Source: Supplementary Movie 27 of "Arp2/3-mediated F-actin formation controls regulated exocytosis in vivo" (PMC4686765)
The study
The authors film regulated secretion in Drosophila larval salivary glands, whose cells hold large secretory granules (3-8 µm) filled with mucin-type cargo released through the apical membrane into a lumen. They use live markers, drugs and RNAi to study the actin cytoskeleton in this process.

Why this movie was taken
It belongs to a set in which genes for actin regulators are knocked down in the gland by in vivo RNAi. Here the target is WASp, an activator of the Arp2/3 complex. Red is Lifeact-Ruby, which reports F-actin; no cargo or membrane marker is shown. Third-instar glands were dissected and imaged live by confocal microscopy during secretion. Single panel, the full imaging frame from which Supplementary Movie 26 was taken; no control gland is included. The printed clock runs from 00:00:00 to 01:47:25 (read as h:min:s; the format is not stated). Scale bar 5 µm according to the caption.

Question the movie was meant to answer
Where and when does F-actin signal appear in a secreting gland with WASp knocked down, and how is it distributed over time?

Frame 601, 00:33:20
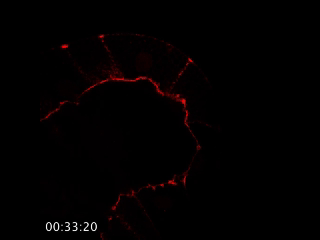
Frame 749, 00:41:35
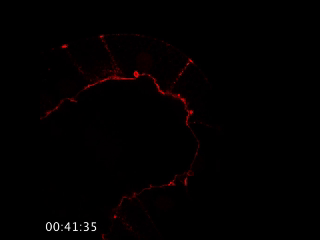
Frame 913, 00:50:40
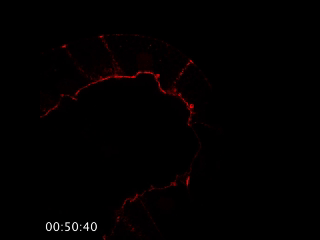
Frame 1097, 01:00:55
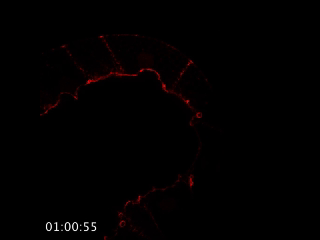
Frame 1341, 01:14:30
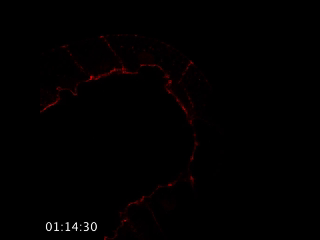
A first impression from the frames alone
Cortical F-actin opens at an existing kink, a granule coats at the gap's edge, and a sharp step persists there. Seen: a notch or step lies on the dome before 38:30. The cortical line breaks there by about 39:35, a ring closes at the edge of the gap and is bright at 41:35, then collapses. Afterwards the cell's apical line stays divided into a flat plate and a basally arched segment, meeting at a step, for roughly 40 min. Established: apical actin clearance before fusion is described in normal glands. Inference: clearance here is wider than one coat and coincides with a mechanical discontinuity, so it may mark a weak cortical point that both permits fusion and lets lumenal pressure push the neighbouring membrane inward.

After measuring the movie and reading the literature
Actin gap before granule coating; step predates it
In one fly salivary gland cell with WASp knocked down, the actin lining opens briefly and narrowly just before one granule is coated, as the authors describe for normal glands, while the sharp step at that spot was already present, changed little at this event, and flattened out later for reasons that are not known.

First, what failed. I tested whether granule events leave lasting steps in the apical line: they do not do so detectably. Across 24 hand-picked ring events the step changed by a median 1.5 px against 1.0 px at random places and times (p = 0.11), and 5 of 9 jumps of the arch lay near a ring onset against 3.8 by chance (p = 0.31). A membrane marker, z-stacks, a tension test and a matched control are not available in this movie.

What is seen: the dome cell's apical actin opens before one granule is coated. The line is unbroken at frame 693, below half at 697 and near background to 729. A stub of coat rises from the arch-side rim at 721, the ring closes by 729-737, shrinks from 8 to 5.5 px and is a blob by 753. The gland does not drift over this time. The reader's sequence is right.

Two parts of the reading fail. The gap is not wider than one coat: 2.8-4.2 px, at most 5.8, against 8 px. And the step is older: plate and arch are level until 241 and stepped by 281, a period with rings at this place and beside it. The step is 3 px before the gap, 4 px while it is open and 5 px after, reaches 7.9 px at 1401 and is 0.5 px at 1681. A coarser flank measure gives only 3.5 to 4.0 px across this event. Persistence is real, but it is reversible and not clearly caused by this granule.

Dimming before coating is a group effect here: median 0.39 of baseline at 24 events against 0.60 at controls. A sustained gap was measurable in only 10 of 24, so the kink event is one of the clearer cases. Normal glands show holes and then rim-first coats in Movie 4, Figure 1e and Supplementary Fig. 1b,c, and the text says so. Later work repeats it. The gap is the known clearance, now seen in a WASp knockdown.

What is left is a shape change in one cell. The arch rises 1.2 px as the gap opens, before the coat, which would suit release of a tethered cortex, but it jumps as much at other times. The lower nuclear edge retreats and returns with the arch, which favours a real bulge over a focus artefact. Lumen pressure, added membrane and tissue tilt remain untested. Movies 2 and 3 look smooth but are shorter, so no WASp effect is claimed.

Verdict: observation confirmed; gap ordinary; weak-point and pressure reading untested and without its main support.

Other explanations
1. Weak cortical point that permits fusion and lets lumen pressure push the membrane in. For: the gap lies at the step; the arch rises 1.2 px in 16 frames as the gap opens, before the coat. Against: step older than gap; comparable arch jumps at 45, 253, 601, 765, 1073 and 1265; jumps not tied to rings, 5 of 9, p = 0.31; step before and after differs by 0.5 px; gaps occur away from kinks. No tension readout. About 10%.
2. Step made by repeated granule events at this spot. For: step appears at 241-281 with rings there at 197-305; flank step rises from 0 to 2.0 px across the 197 event and changes from -1.5 to 1.5 px across the 285 event. Against: the 261 event gives 0.5 px, and 24 events as a group do not differ from random, p = 0.11. About 25%.
3. Out-of-focus dip or tilt. For: single plane, no membrane marker; dim strip at x 136-140 late. Against: coat starts at the gap rim and fills the gap within about 100 s; gland outline does not shift. About 15% for the gap, about 35% for the late dim strip.
4. Plate is a junction-rich or fusion-poor strip. For: after 725 the detector finds none at x 122-135 and three on the arch or its right shoulder up to x 165 (797, 833, 1061). Against: rings on or near the plate at 133, 197 and 417, and by eye at 1461. Small counts. About 25%.
5. Codec or noise: under 5% for the gap; possible for the stepwise timing of the arch.
6. Loss of WASp as cause: untestable here; clearing is normal in Figure 1e and Supplementary Fig. 1b,c.

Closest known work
Nearest: PMC4686765 (opened; source): same gap, same order, same rim-first coat, in normal glands in 3D; nothing on kinks or steps.
PMC10038153, Swip-1 (opened, passages): Swip-1, like F-actin, is cleared at the fusion point, then coats the granule; no step or repeat site.
PMC10501449, fusion pores (opened, passages): pores widen before actomyosin; LifeAct about 50 s after fusion; Arp3 knockdown or CK666 gives full collapse and repeated fusion of a vesicle; no lasting step described in the passages read.
PMC9944300, inverse blebs (not opened, abstract only): a lead for the pressure reading in another cell type.
Left as new: only one unexplained, reversible step in one cell, and the nuclear edge moving with the arch.

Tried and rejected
'Clearance wider than one coat': rejected, 2.8-4.2 px (5.8 px at most) against an 8 px ring. 'Step follows from this gap': rejected, step dates from 241-281. 'Granule events leave lasting steps': not supported, 13 of 24 events with 1.5 px or more against 45% at random, p = 0.11. 'Arch jumps follow ring onsets': not supported, 5 of 9 against 3.8 by chance. 'A sustained gap precedes every coat': not supported, 10 of 24. Nuclear mask failed at frames 201 and 301 and was cut by the arch; replaced by a vertical profile, still cut 3 px above the arch. Circle fits at 745-749 landed on the plate end and were discarded. Drift of 1.4 px at frames 1329-1377, outside the event. The detector in a check misses faint late rings seen in a check. Movie 26 shows another region.

